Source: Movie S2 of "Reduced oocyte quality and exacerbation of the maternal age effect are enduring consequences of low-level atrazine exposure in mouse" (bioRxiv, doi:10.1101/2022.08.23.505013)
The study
The authors give female C57BL/6J mice the herbicide atrazine in drinking water, during development (through the dam, from embryonic day 0.5 to weaning at 21 days) or in adulthood, and test whether it affects oocyte quality and chromosome behaviour in meiosis.

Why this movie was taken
It is one of three example movies from live imaging of meiosis I in oocytes from the developmental exposure experiment, which compared unexposed controls with high dose atrazine (33 mg/L). The caption does not say which group this oocyte came from. Oocytes were matured in culture and imaged between about 9 and 12 h. One oocyte, single panel: chromosomes are white, labelled with the DNA dye SiR-DNA; spindle and cell outline are not labelled. Confocal, 18 z-sections 2 µm apart, 6 min between frames; how the sections are combined is not stated. The printed clock (hh:mm) runs from -00:30 to 00:18, with zero at anaphase I onset. Scale bar 10 µm.

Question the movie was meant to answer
How do the chromosomes of this oocyte behave, in position and movement, before and after time zero?

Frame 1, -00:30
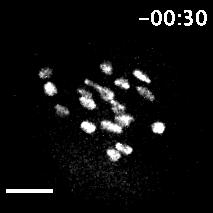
This mouse oocyte is in late meiosis I, when its 20 bivalents (homologous pairs held together by crossovers and arm cohesion) should sit on a spindle built without centrosomes. Normally, kinetochore microtubules and motors pull each pair toward opposite poles until the bivalents gather at the equator. Once the spindle checkpoint quietens, APC/C triggers destruction of securin and cyclin B1, and separase cuts arm cohesin so the homologues part. In mouse oocytes the checkpoint tolerates a few misplaced bivalents, so anaphase can begin with some unaligned, risking aneuploid eggs. The experiment asks whether developmental atrazine exposure disturbs this sequence; this oocyte's group is not given.

Thirty minutes before anaphase, the chromosomes are condensed but not congressed into a compact plate. SiR-DNA resolves about 17 bodies, some probably overlapping bivalents, scattered over roughly 27 by 21 µm, about the size of a whole spindle. Many are elongated along one shared direction, which suggests bivalents stretched between opposing poles along the spindle axis. Three at one flank and a round one at the opposite flank lie well away from the central group and may be near the poles. With the spindle unlabelled, a tilted view of the plate could exaggerate the scatter, but probably would not explain these outliers.

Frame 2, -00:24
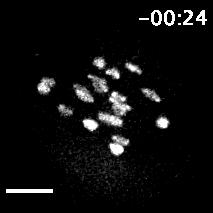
The bivalents are still being moved along the spindle without settling at its equator, so congression has made no clear net progress 24 minutes before anaphase. Most bivalents on one side of the group have shifted about 2 µm the same way, which may be spindle drift or a slight turn. One elongated bivalent there ran against this by about 1.5 µm along the presumed spindle axis, widening the gap to its neighbour from about 4 to 7 µm. Because drift of the whole spindle would have carried it along, its own kinetochores were probably being pulled.

The outliers remain. The lone round chromosome has ended about 1.5 µm farther from the central group, while on the opposite flank two of the three now touch or overlap and the third lies slightly nearer the centre. Their compact shape may mean little bipolar tension, though elongated bodies seen end-on would also look round.

One long central body with a thin drawn-out tip has shortened from about 7.5 to 5.5 µm; a stretched bivalent may have partly relaxed, or two overlapping chromosomes shifted. No homologue separation is evident.

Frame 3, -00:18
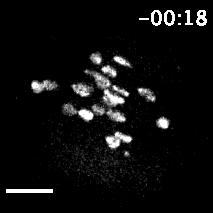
The bivalents are still under pull along the spindle but have not congressed. Most of the central group has shifted roughly 1 to 2 µm the same way, suggesting that the spindle itself drifted or rotated, so only movements against that trend point to individual kinetochore forces. The lone round chromosome did not follow this shift and is now about 1 µm farther from the central group. On the opposite flank, the touching pair has drawn out from about 4 to nearly 6 µm as its outer member moved away, while the third body moved about 1 µm inward.

The central body with the drawn-out tip has extended it again, lengthening from about 5.5 to 7 µm after its earlier shortening. This is what one would expect if one kinetochore is alternately pulled and released while cohesion still holds the homologues.

Elsewhere in the central group, a different body about 5.5 µm long has given way to two, whose centres lie about 4 µm apart. Overlapping chromosomes that shifted would explain this most simply, though early homologue separation cannot be excluded. A new tiny spot at the group's edge may be a chromosome only partly within the imaged depth.

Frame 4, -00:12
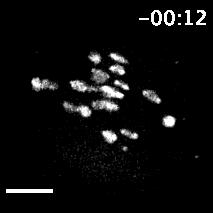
Twelve minutes before anaphase the bivalents are still being pulled back and forth rather than settling at the equator, and their spread along the presumed spindle axis has grown slightly, from about 27 to 28 µm. The lone round chromosome and the elongated bivalent nearest it have both moved about 1.2 µm farther outward, while the outer pair on the opposite flank has held its place.

The central bivalent with the drawn-out tip has shortened from about 7 to 4 µm. It probably recoiled as one kinetochore lost pull, with cohesion still joining its homologues, although tilting in depth could look similar. Two touching bivalents at the group's edge have slid apart, their centres going from about 2.5 to 4 µm. One of these, and a thin central body, show bright ends and a dimmer middle, as expected of homologues pulled toward opposite poles but still linked. There is no collective separation, so anaphase has not begun; little time remains to align the outliers.

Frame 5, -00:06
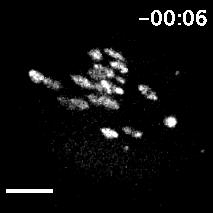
Six minutes before anaphase, the bivalents are under stronger visible stretch but still not aligned. Most elongated ones that can be measured have lengthened by roughly 0.5 µm or more. Their shared direction has turned only about 5 degrees, with individual axes tilting either way, so spindle rotation explains little of the change.

The far-flank pair has drawn out from about 6 to 7 µm, and its outer member has changed from compact to elongated, suggesting that it has turned or come under bipolar tension. The bright central body now shows two masses about 3 µm apart. This fits homologues pulled toward opposite poles, perhaps with weakening cohesion, though two overlapping chromosomes could also have slid apart. The edge bivalent likewise has a dimmer middle.

The elongated outlier has moved back inward by about 1 µm, reversing direction as it has in each interval so far; such back-and-forth motion suggests that both poles pull on it. The lone round chromosome shows no such reversal and is now nearly 15 µm from the middle of the central group, compared with about 10 µm at the start. Anaphase therefore seems likely to start with it misaligned; collective separation is not yet visible.

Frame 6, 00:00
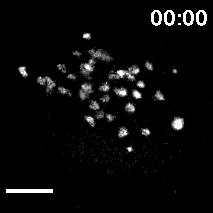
The oocyte has entered anaphase I: within six minutes most bivalents have come apart, as expected if separase has cut arm cohesin along nearly all of them at once. The elongated bodies have largely given way to compact ones about half as long, and the count has risen from about 17 to roughly 30, though overlap hides some. The small bodies are probably homologues, each still two sister chromatids. At the group's lower edge, two stretched bivalents seem to have become likely partners about 7 to 8 µm apart.

The homologues do not yet form two clean sets. That alone is normal at onset: in this study's example of normal segregation they are also still mixed at time zero, but span only about 18 µm. Here they span about 35 µm, because the bivalents started from staggered positions.

The lone round chromosome has moved about 1.5 µm farther out without dividing. It keeps the size and brightness it had before anaphase, while the other bodies have roughly halved in size, so it is more likely an intact bivalent than one homologue hiding its partner in depth. One dim elongated body also seems undivided, or is an overlap. Anaphase has therefore begun despite misalignment, so any remaining checkpoint signal was too weak to stop it.

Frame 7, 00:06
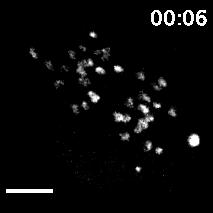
The homologues are now being carried toward opposite poles. A gap has opened across what was the mixed central group, about 3 µm wide as a straight empty band, with the nearest chromosomes facing each other across it 5 to 7.5 µm apart. It leaves two loose sets whose centres are roughly 17 µm apart. Kinetochore-fibre shortening and spindle elongation could both contribute; without labelled microtubules they cannot be told apart. In this study's example of normal segregation the sets are only slightly farther apart at this time, about 19 µm, but the gap is about 10 µm wide because each set is compact.

The axis between the outermost chromosomes has turned by about 10 degrees and lengthened from about 35 to 39 µm, so some of each chromosome's movement is spindle rotation.

No chromosome clearly lags in the gap, but both sets remain staggered, as their unaligned start would predict. About 17 or 18 bodies are resolved in each; overlap prevents checking for 20. The large round chromosome moved about 5 µm alongside its nearest set, still undivided. If it is an intact bivalent, both homologues are going to one pole, which would make the egg aneuploid.

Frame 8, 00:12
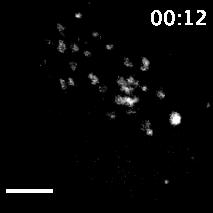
Separation of the homologues has nearly stalled, while the dividing apparatus moves as a unit. Both sets have shifted about 4 to 5 µm the same way, largely along the spindle axis, yet their centres remain about 16 to 17 µm apart. In mouse oocytes the spindle is carried toward the cortex before a polar body forms, so this may be such migration; with the cell outline unlabelled, rolling of the oocyte fits equally well.

In the set containing the round body, several chromosomes have merged into a band about 5 µm long, probably beginning to gather near their pole. The round body remains undivided but is 1.5 to 2 µm closer to that set, consistent with shared poleward transport. The leading set is dimmer, with only about 13 bodies visible, probably because some left the imaged depth.

A dim body now lies in the gap, and may be a laggard or one rising into view. A small isolated spot I may have counted earlier has no counterpart moving with the sets, so it is probably not on the spindle.

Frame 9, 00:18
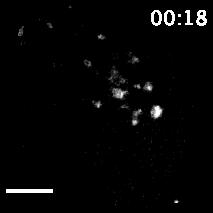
The dividing apparatus is still moving as a unit toward the leading pole, while the trailing set tightens unevenly. Most of its bodies have shifted about 1.5 to 4 µm that way. The round body has moved about 4 µm and the merged band only about 2, bringing them from 11 to 9 µm apart. The band has become a compact clump, as expected of homologues gathering near their pole, though others remain well outside it.

Of the leading set's 13 or so bodies, only five to seven dim ones remain. They have probably left the imaged depth or field, so further separation cannot be measured, and the possible laggard cannot be traced. The isolated spot has moved nearly 5 µm the opposite way, supporting its not being on the spindle.

The large body has stayed in one piece for 18 minutes and has kept nearly its pre-anaphase size and brightness. It now shows a dimmer shoulder on one side, which may be part of the same pair turning, or homologues lying side by side, but no gap has opened. This makes an intact bivalent going to one pole the likeliest reading, without proving it. This oocyte thus divided from unaligned chromosomes, with an aneuploid outcome likely; its treatment cannot be inferred.

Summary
In meiosis I, spindle microtubules pull each bivalent toward both poles until it balances near the equator. Separase then cuts arm cohesin and the homologues part. From -00:30 to -00:06 this oocyte's bivalents stayed condensed and many looked stretched along one axis, but they never gathered into a plate. Some moved against their neighbours; one elongated outlier went back and forth by about 1 µm, while the round body receded from about 10 to 15 µm from the middle of the central group. By 00:00 most bivalents had come apart within about one frame interval, so cohesion was probably lost nearly synchronously. By 00:06 the homologues formed two loose sets about 17 µm apart, with a narrow gap between them. At 00:12 the distance was almost unchanged while both sets moved together by about 5 µm, through spindle migration or oocyte rolling. By 00:18 part of the trailing set had clumped near its presumed pole, but the leading set had largely faded from view. The round body never visibly divided and travelled alongside the trailing set.

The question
The movie answers this partly. Before time zero, the chromosomes were misaligned and still moving: in all five frames from -00:30 to -00:06 they spread over about 29 to 33 µm along the spindle axis, compared with about 10 to 12 µm for most of that time in the study's example of normal segregation. Anaphase nevertheless began. Other work finds that the oocyte checkpoint responds weakly to a few misaligned chromosomes (PMC3898714). Afterwards most homologues separated in two directions, seen best at 00:06, but in loose, staggered sets. The round body stayed whole from 00:00 to 00:18 at nearly its pre-anaphase size and brightness, while other bodies roughly halved in size. Both homologues going to one pole is therefore the likeliest reading, and the authors' legend calls this oocyte an example of homologue nondisjunction; the frames alone do not prove it. Overlap prevents a count of 20 per set, and a possible laggard at 00:12 could not be followed. Without spindle or cell outline, pole positions and polar body formation are unknown. One oocyte of undisclosed group says nothing about atrazine's effect. The dye is a further caution: SiR-DNA with light disturbs anaphase in human cell lines (PMC10509460), and the authors suspect it raised errors in their controls.

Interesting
1. The round body stays large, bright and undivided after the other bivalents split, and unlike the elongated outlier it shows no back-and-forth motion along the axis beforehand. Both homologues may be attached to one pole, giving little tension yet not blocking anaphase. Confidence is fairly high that it is undivided, low on the cause. Depth-resolved imaging with labelled kinetochores and a Mad2 reporter, then chromosome counts in the egg, would test this.

2. The homologue sets remain broad at 00:06, roughly 15 to 18 µm in both directions. In the normal example the sets are similarly wide across the spindle but only about 9 µm deep along it. The excess therefore lies mainly along the axis, which favours a retained staggered start over poorly focused acentrosomal poles. Confidence is high in the spread, moderate in this explanation. Labelled tubulin and pole proteins such as pericentrin would separate the two.

3. Some bodies have bright ends and a dim middle by -00:12 and -00:06, before collective separation. Strong pulling, weakened cohesion or terminal crossovers could cause this. Confidence is low, because neighbouring chromosomes may overlap. Kinetochore-pair distances, REC8 staining and MLH1 crossover maps in fetal oocytes, compared between groups, would help.

